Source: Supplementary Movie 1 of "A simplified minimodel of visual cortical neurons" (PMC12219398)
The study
The authors record thousands of neurons in mouse primary visual cortex (V1) with a two-photon mesoscope while showing tens of thousands of natural images, then fit neural network models that predict each neuron's response from the image.

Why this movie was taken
It illustrates the raw recordings. Mice express the calcium indicator jGCaMP8s in excitatory neurons (TetO-jGCaMP8s x Camk2a-tTA; brighter when calcium rises). They are head-mounted under the microscope, awake and free to run on an air-floating ball. Top: the stimulus shown on screens around the mouse; each image is flashed for 66.7 ms, alternating with 66.7 ms of plain gray (7.5 images per second). Bottom: four panels of raw, unprocessed calcium imaging at four depths, filmed at the same time as the stimulus. Four-depth recordings in the paper were at 100, 140, 220 and 260 µm; which panel is which depth is not stated. Recorded at 30 Hz, played at 0.5x speed. No clock or scale bar.

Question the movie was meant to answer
What does raw activity in V1 look like at each depth while images are flashed, and how does it vary over time and between cells?

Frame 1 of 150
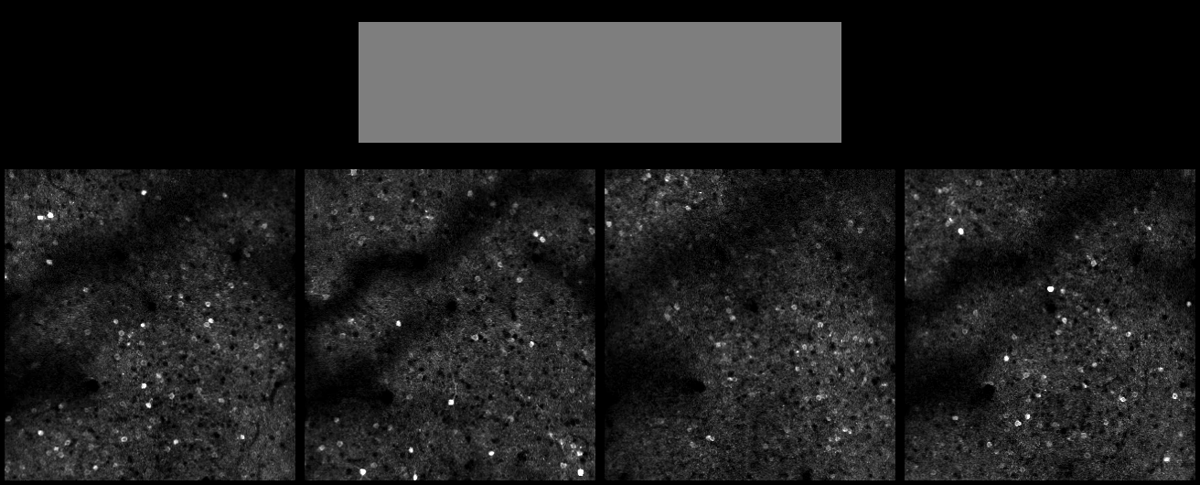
These excitatory neurons of mouse V1, at depths that mostly span layer 2/3, receive visual input relayed from retina through thalamus to layer 4, then combine it with recurrent, inhibitory and behavioural-state signals. Each neuron typically prefers particular local features, so a natural image should drive only a small, distinctive subset. Spikes open voltage-gated calcium channels, and jGCaMP8s brightens as calcium binds. The sensor rises within tens of milliseconds but fades over hundreds, so responses to images arriving every 133 ms can overlap. The experiment asks which cells each image recruits, and how reliably.

At this moment the screen is gray, yet a scattered minority of somata shines well above the rest at all four depths, including two adjacent cells in the close-up. They may be firing spontaneously, carrying calcium from an earlier image, or simply expressing more sensor; one frame cannot separate these. Many somata appear as rings because the sensor is largely excluded from the nucleus. The diffuse glow between them is neuropil, the dendrites and axons of labelled cells, while small dark holes are probably unlabelled cells, nuclei of dim neurons, or capillaries. Overlying surface vessels probably cast the broad dark bands repeated across panels, so darkness there does not mean silent neurons.

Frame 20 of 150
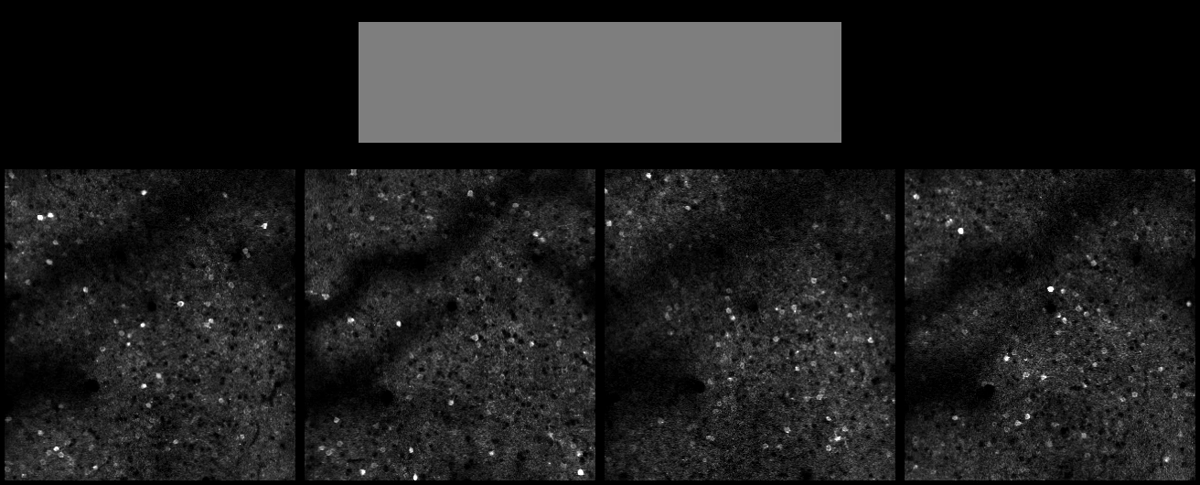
V1 is active without an image to drive it: the screen is gray in every frame, yet the set of bright neurons changes at all four depths. In the first panel, a soma near the upper right edge lights up midway and stays bright, while several central and lower cells fade. In the second, a bright soma below centre loses nearly half its signal. Late in the third, a small group near the lower edge brightens. Because these cells change separately and hold their new level for several frames, shifting focus or a global brightness change is unlikely to explain them.

The late onsets argue against leftover calcium from an earlier image. They probably reflect spontaneous firing, from recurrent cortical input and behavioural state, though the mouse's running is not shown. Slow sensor decay probably outlasts the bursts. Other somata, such as the adjacent pair at upper left in the first panel, vary little, consistent with high resting fluorescence or sustained firing.

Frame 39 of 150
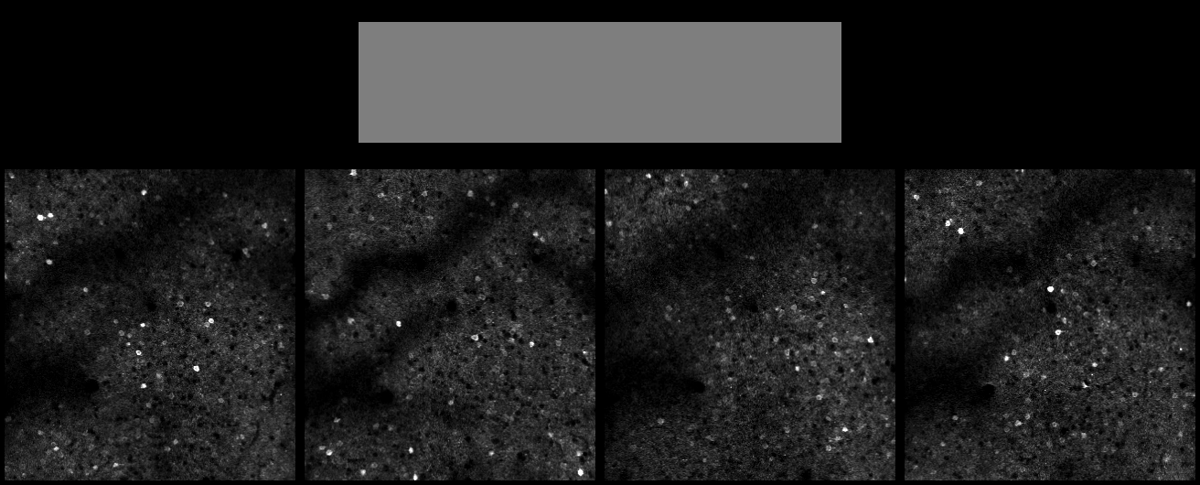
V1's ongoing activity passes from one sparse set of neurons to another, still without an image: the screen stays gray throughout, so flashing has not begun and this activity is not image-evoked.

In the first panel, the upper-right soma that had switched on now fades, while a cell below centre lights up late. In the second, a lower-left soma comes on early and stays bright. In the third, a soma right of centre brightens quickly and then declines gradually, as expected when a short burst loads the sensor and calcium then clears. The lower group there mostly dims, but one member remains bright, so its cells are not locked together. In the fourth, a soma strengthens beside its bright upper-left neighbour, perhaps through shared input.

Twice, for one or two frames near 0.8 and 1.15 s, many bright somata at all four depths dim together and recover within about 100 ms, including one of the first panel's adjacent pair and the soma between the second panel's vessel bands. Such simultaneous, reversible dimming probably means the brain shifted along the depth axis, as it can when a mouse moves, rather than cells falling silent. Only changes that outlast these moments report calcium.

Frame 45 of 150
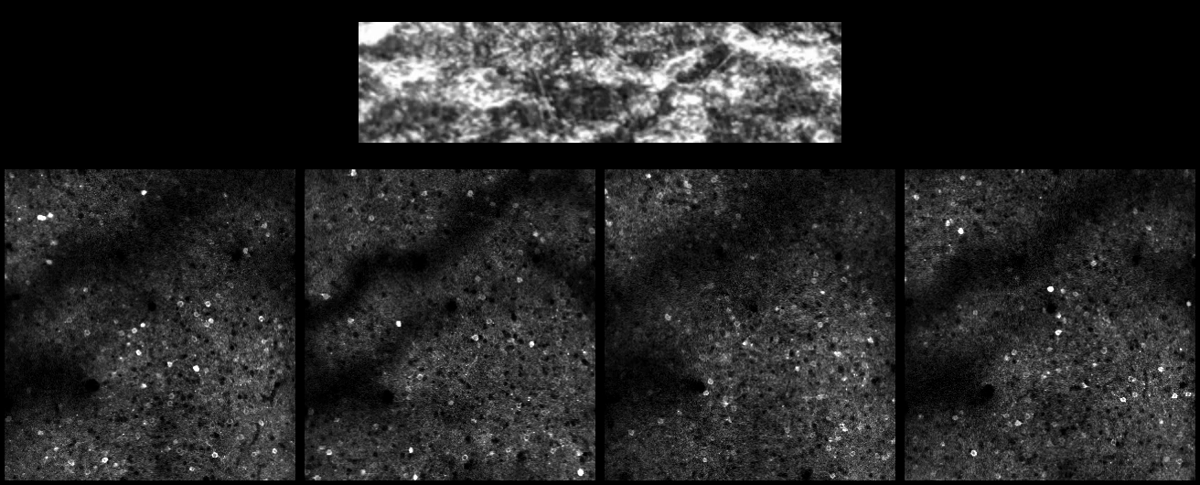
V1 now answers the first image of the movie. For the two frames the picture is on, the neurons look as before. Then, with the screen already gray again, neuropil brightens at all four depths and many previously faint somata emerge as rings. At 33 ms per frame, that lag of roughly 70 ms fits transmission through retina, thalamus and layer 4 plus sensor rise. Stray screen light should instead peak while the image is on.

The response is uneven across the cortex. Lower tissue rises first and furthest, by about 40% within 130 ms, while tissue above the upper vessel band rises about 25 to 30%; line-by-line scanning could account for part of the lead but not for the difference in size. Newly bright cells include somata low in the first panel, one beside the dark vessel region in the third, and several lower right in the fourth. They probably prefer features in that image, while the neuropil glow reports calcium in many dendrites and axons. Cells already bright largely persist, so evoked activity adds to ongoing activity. The second image has just appeared, too recently to explain this rise. Novelty or arousal may contribute.

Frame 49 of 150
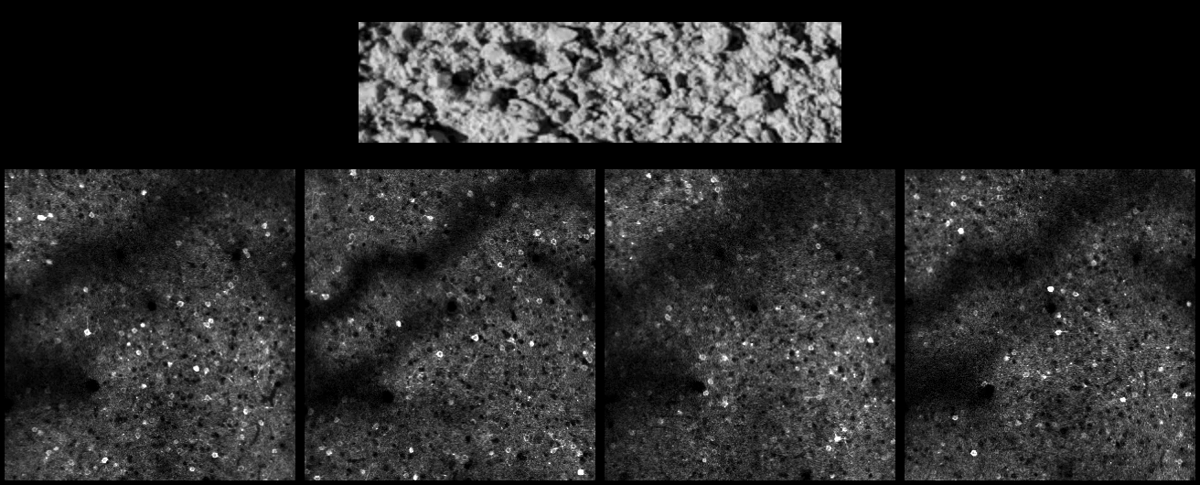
V1 adds a second, differently composed response on top of its first, as expected if the second image recruits neurons with other feature preferences before the earlier calcium has cleared. Neuropil roughly holds its level while that image is on, then climbs steeply during the following gray at all four depths, to about 1.6 times its level before flashing. This time tissue above the upper vessel band gains more than lower tissue, the reverse of the first response, so the two images probably drove different patches.

In the second panel, several faint or invisible somata near the dark vessel band become sharp rings two to three frames after image onset (about 70 to 100 ms), and some strengthen further. The third image has only just appeared, so it cannot have driven them. A soma left of centre in the first panel and one at lower right in the third also brighten, while several cells lit after the first image, low in the first panel and lower right in the fourth, weaken as firing drops and calcium clears. One member of the first panel's adjacent pair dims for a single frame and returns, probably through a brief shift in depth. One presentation cannot separate image selectivity from ongoing fluctuation or a rise in arousal.

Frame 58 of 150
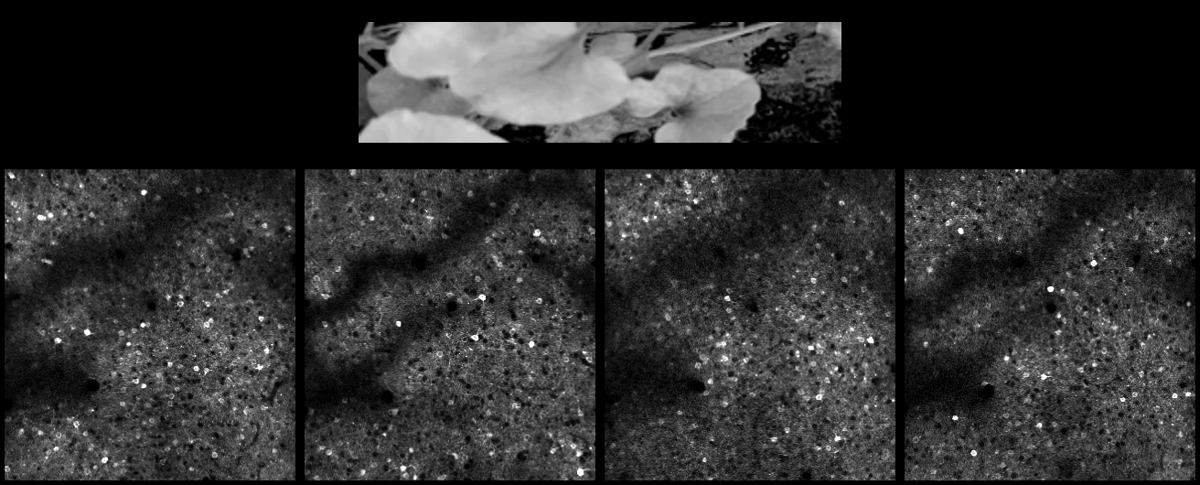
V1 keeps following the flashes, but each image reshapes only part of the active set. In the third panel, neuropil stays level just after the third image ends, brightens about three movie frames after that image's onset, sags as the fourth image is shown, and climbs again during the next gray. The other depths do the same, which strengthens the idea that population input follows the flash cycle. Because images arrive faster than the sensor decays (half-decay about 200 ms in mouse brain, PMC10060165), each response starts from the remains of the last. Neuropil now stands about 75 to 80% above its level before flashing, and roughly twice as many somata are bright.

Single cells outlast that rhythm. A soma just below the third panel's upper dark band switches on abruptly with the first neuropil rise and stays bright through the next cycle. It probably fired to the third image, then either kept firing or still holds calcium that has not cleared. By the end, new bright somata also stand out at the upper left corner of the first panel, right of centre in the second and upper right in the fourth, while rings in the second fade. The fifth image has only just appeared, so it drove none of this.

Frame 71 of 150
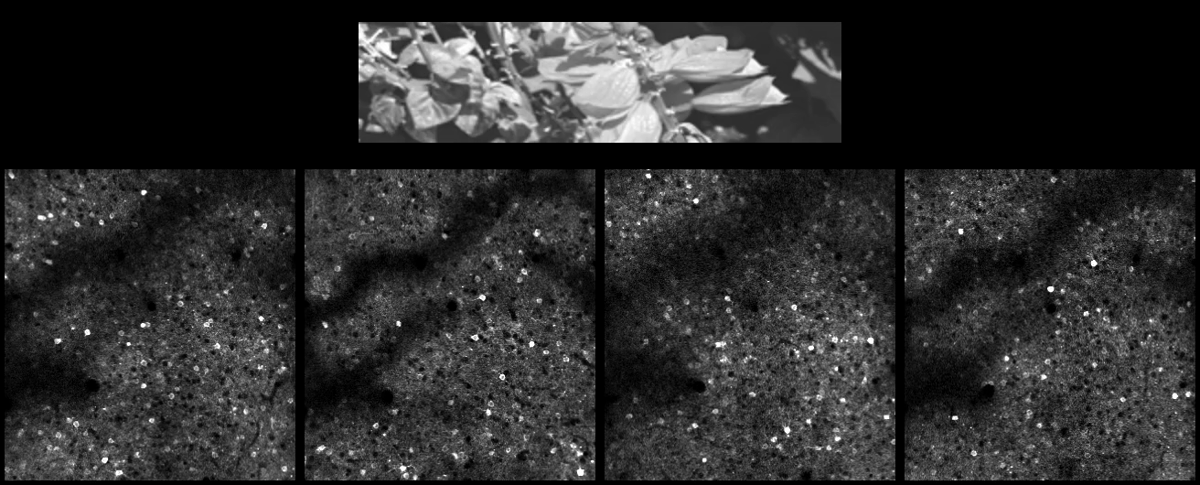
V1's shared response peaks and then weakens while single neurons keep changing over. As the fifth image gives way to gray, neuropil brightens sharply at all four depths, reaching almost twice its level before flashing, then falls by the sixth. After the sixth and seventh images it shows no comparable rise, even near the three-frame lag of the earlier peak, although it stays well above the pre-flash level. These pictures may drive the local population less, or synaptic depression, inhibition or a shift in behavioural state may have reduced the response; without repeats these cannot be separated.

Individual cells differ in how long they stay lit. Below the third panel's upper vessel band, one ring appears with the neuropil surge, is faint one image later and then disappears, as expected from a brief burst. A nearby cell to its lower right brightens three frames after the sixth image's onset, steps up again after the seventh and remains bright, suggesting renewed firing. The upper-left group there dims except for a few somata, while a ring right of the second panel's centre newly stands out.

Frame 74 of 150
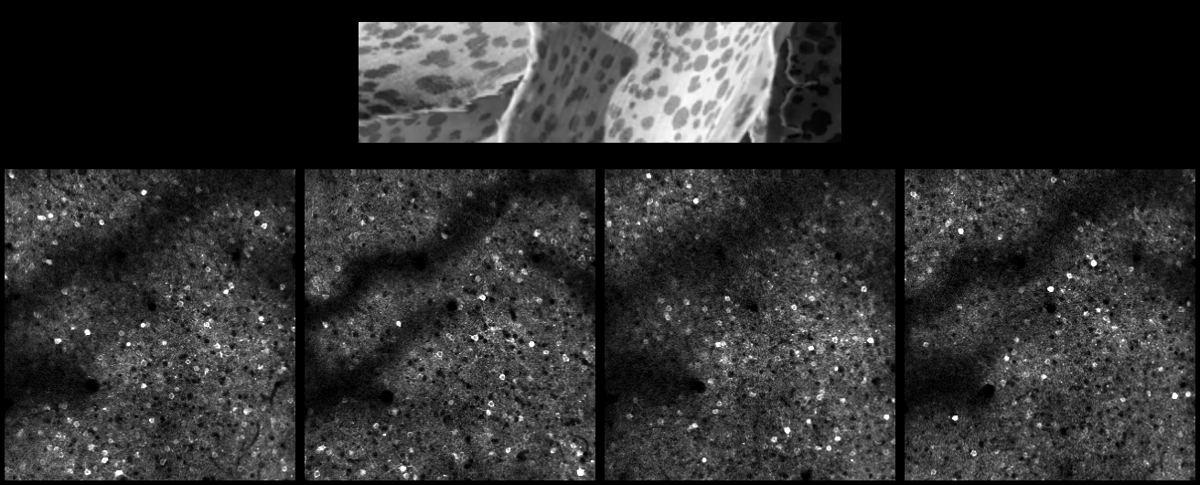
V1's shared response returns, so the weak responses to the sixth and seventh images did not mark a steady decline. After the eighth image, neuropil beside the third panel's upper vessel band brightens as the screen turns gray, stays elevated through the gray period and eases only slightly by the current frame. The first panel's neuropil also brightens. The ninth image has only just appeared, so it cannot have driven this rise.

Recovery within a few flashes weakens lasting synaptic depression as the explanation. The eighth image probably matched more local neurons' preferences, although a brief change in inhibition or behavioural state could also raise the gain.

Somata join the neuropil: below the third panel's vessel band, a ring appears among already bright neighbours and persists, probably reporting new spikes and slow calcium clearance. Its brightest upper-left somata change little, so shared input appears to recruit additional cells without resetting ongoing activity.

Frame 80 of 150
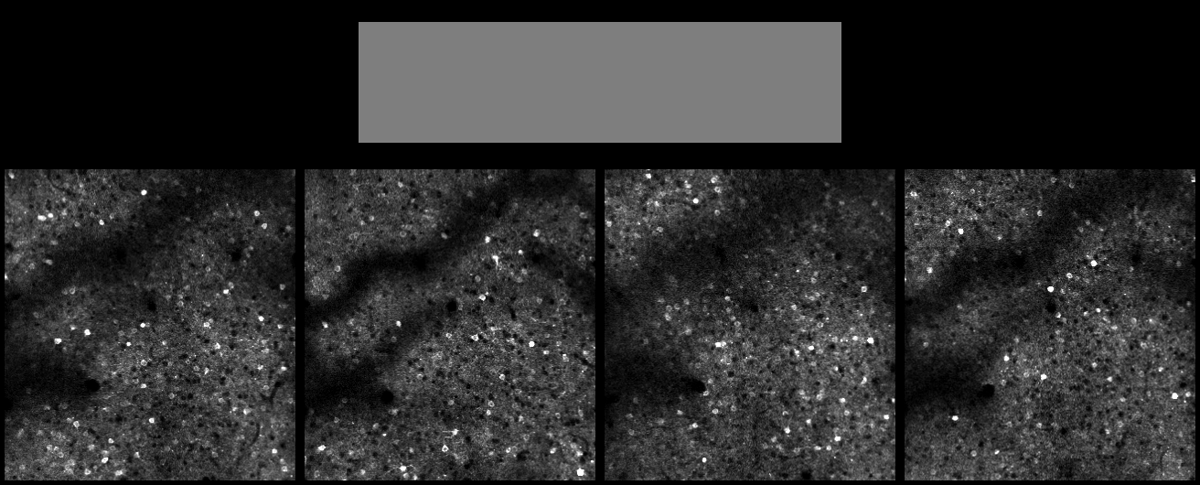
V1 lets the eighth image's response fade, then starts a more local one. Third-panel neuropil is only slightly raised as the ninth image gives way to gray, then sinks and stays dim while the tenth image is on, so the ninth probably drove this patch weakly. First-panel neuropil and several of its lower somata also dim, as expected when firing drops and calcium clears.

As the tenth image ends, about two movie frames after its onset, neuropil above the third panel's upper vessel band brightens abruptly and nearby somata sharpen into rings, including two to the right of the steady brightest cell. Tissue below the band changes much less. V1 is known to map visual space across its surface, so strong contrast in one part of the image could drive one patch, though this is a guess from a response just starting.

In the second panel, a few somata near the upper vessel band brighten after the ninth image and stay bright, so single cells can respond while the shared signal falls.

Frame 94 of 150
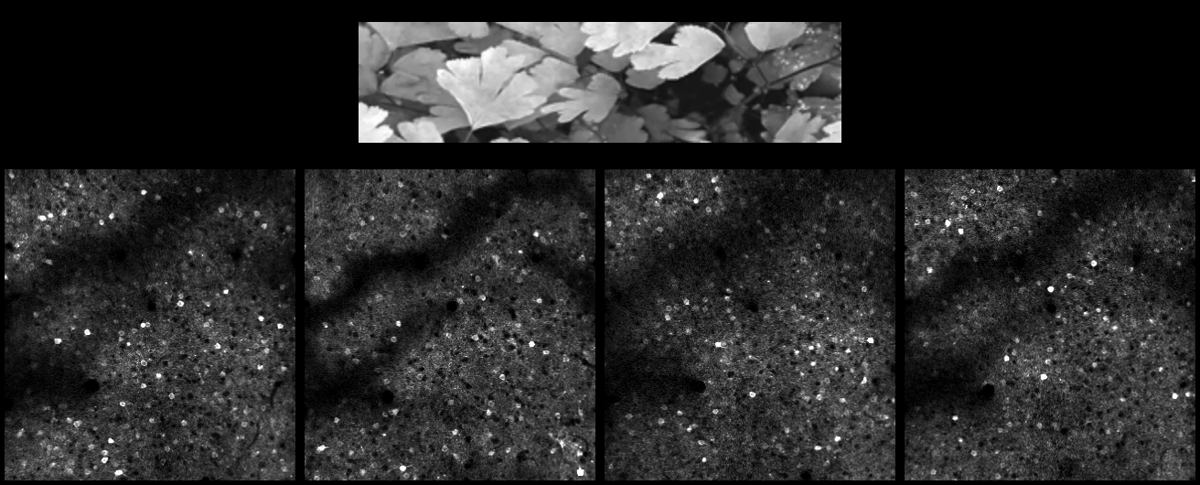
V1's patchy response to the tenth image ends quickly, and after one more shared response the population input declines. Neuropil above the third panel's upper vessel band is already dimmer as the eleventh image appears, about 130 ms after the tenth began. By the gray after the eleventh image, neuropil brightens again at all four depths. The twelfth and thirteenth images then add almost nothing, and tissue dims steadily until the fourteenth appears, from about 1.75 to 1.5 times the level before flashing. Tissue above the upper vessel band holds its level longest, most clearly in the fourth panel. Poorly matched images, adaptation, or a fall in arousal could each explain this sinking baseline.

Individual neurons run on longer clocks. In the third panel's upper-left group, a soma that had been modest becomes one of the brightest two movie frames after the eleventh image's onset and stays bright for at least 300 ms. It may be firing repeatedly or clearing a large calcium load. Below the second panel's upper vessel band, an elongated bright soma and its upper-left neighbour fade over several flashes, as expected when firing stops and calcium clears, while another bright cell to their right persists. Shared input therefore falls without silencing every neuron.

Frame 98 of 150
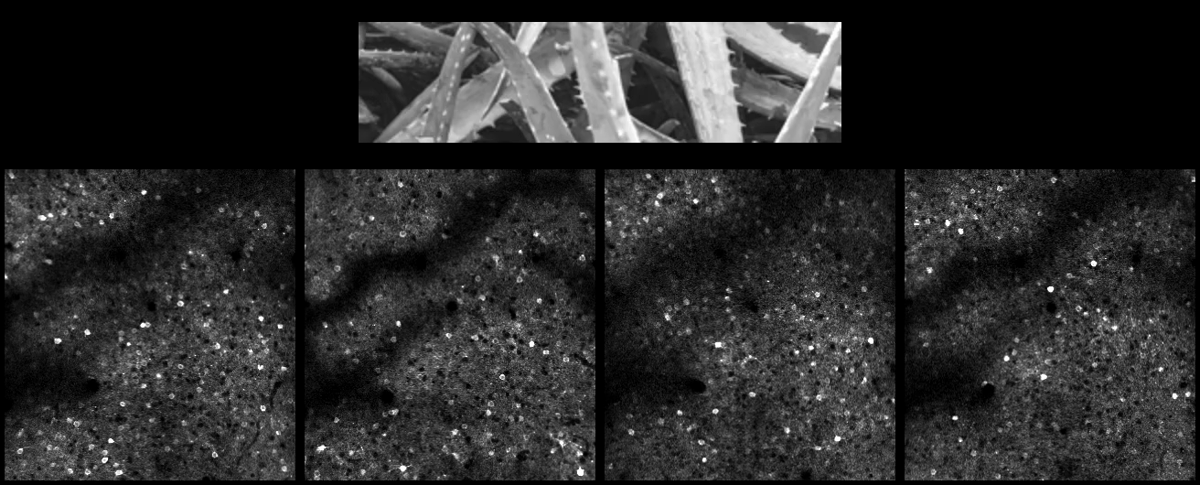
V1 answers the fourteenth image with another brief population response that adds a few neurons to the active set. In the third panel, tissue stays dim while the image is on. About two movie frames (roughly 70 ms) after onset, as the screen turns gray, neuropil above the upper vessel band brightens. It remains raised through the gray, then dims as the fifteenth image appears, too soon for that image to have caused the fall.

Next to the brightest upper-left soma, a neighbour becomes conspicuous as the neuropil rises; a ring below it sharpens one frame later. Both stay visible as neuropil fades, probably because their spikes left a calcium and sensor signal that decays slowly. The brightest soma itself hardly changes, while a ring below the vessel band weakens. Tissue below the band also brightens somewhat, so this response looks less confined than the tenth image's, consistent with a different spatial pattern of drive, though a change in gain remains possible.

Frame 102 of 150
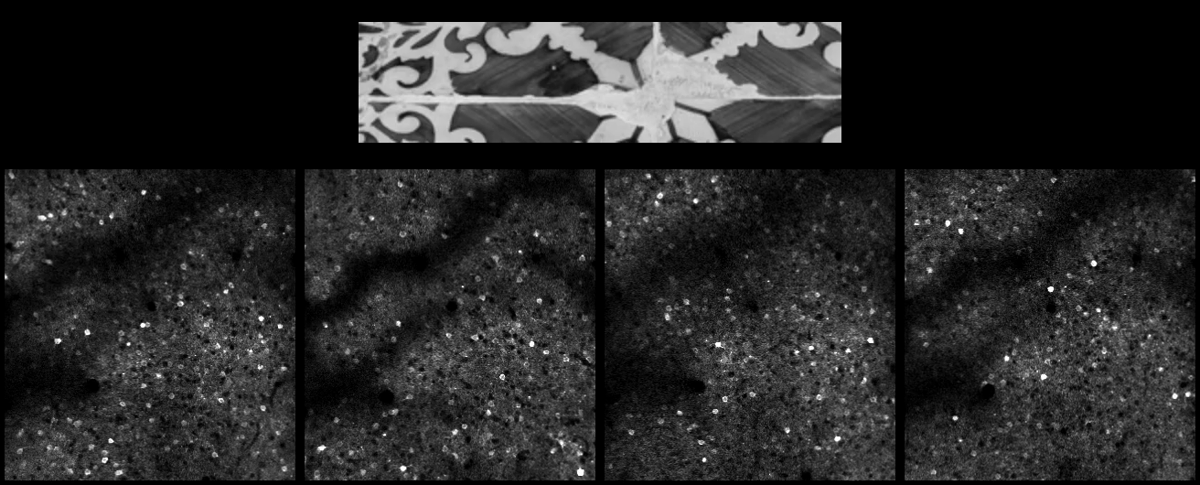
V1 lets the fourteenth image's population response drain away, and the fifteenth produces no shared rise in its place. Third-panel neuropil dims while the fifteenth image is on and keeps falling through the following gray, although the window covers the usual lag of two to three movie frames. The other three depths sink in the same way. The image may have matched few local preferences, or inhibition or behavioural state may have lowered the gain. The sixteenth image has only just appeared, so it cannot have contributed.

Individual cells clear at different rates. Above the third panel's upper vessel band, a ring below and to the right of the bright isolated soma weakens, as expected after a short burst, while that soma and the close pair to its left remain bright. In the fourth panel, two bright somata at the lower right edge hold their level while the tissue around them dims. Few cells brighten anywhere in this interval, so the fifteenth image probably recruited little of this population.

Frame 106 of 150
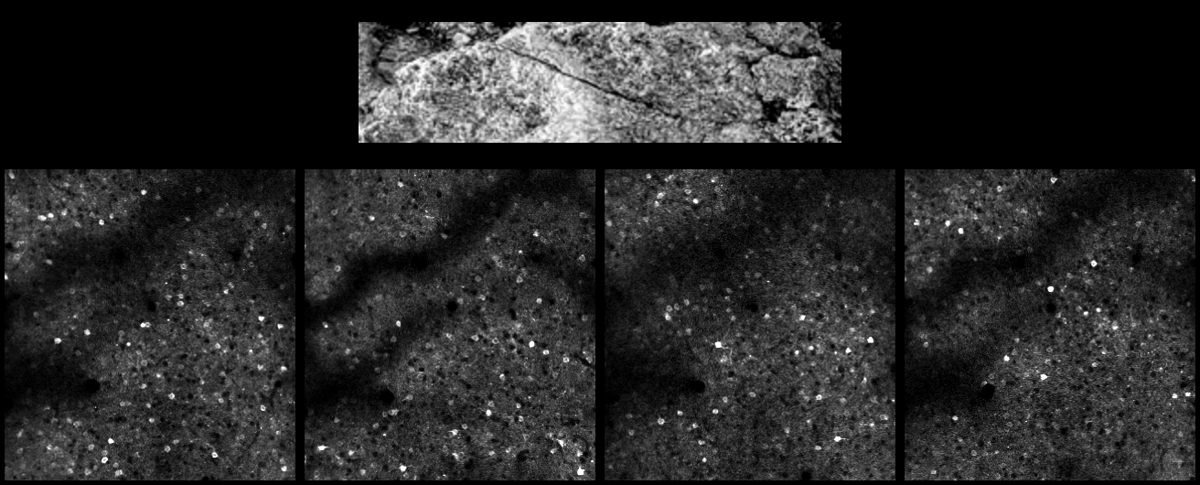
V1 answers the sixteenth image with another brief, patchy response, ending the lull left by the fifteenth. In the third panel, neuropil above the upper vessel band stays dim while the image is on, then brightens about two movie frames after onset, as the screen turns gray. One frame later, several somata there sharpen, including a ring just above and to the left of the bright isolated soma. Neuropil is easing by the current frame, but that ring remains visible, as expected if calcium from recent spikes is still clearing. The seventeenth image has only just appeared, so it drove none of this.

Tissue above the upper vessel band rises at all four depths, whereas middle and lower tissue rises less in every panel. This matching pattern at four depths argues against one uniform gain change and fits a column of cortex receiving stronger drive. The sixteenth image may have driven one part of the visual map, as suggested for the tenth, though locally differing ongoing activity remains possible.

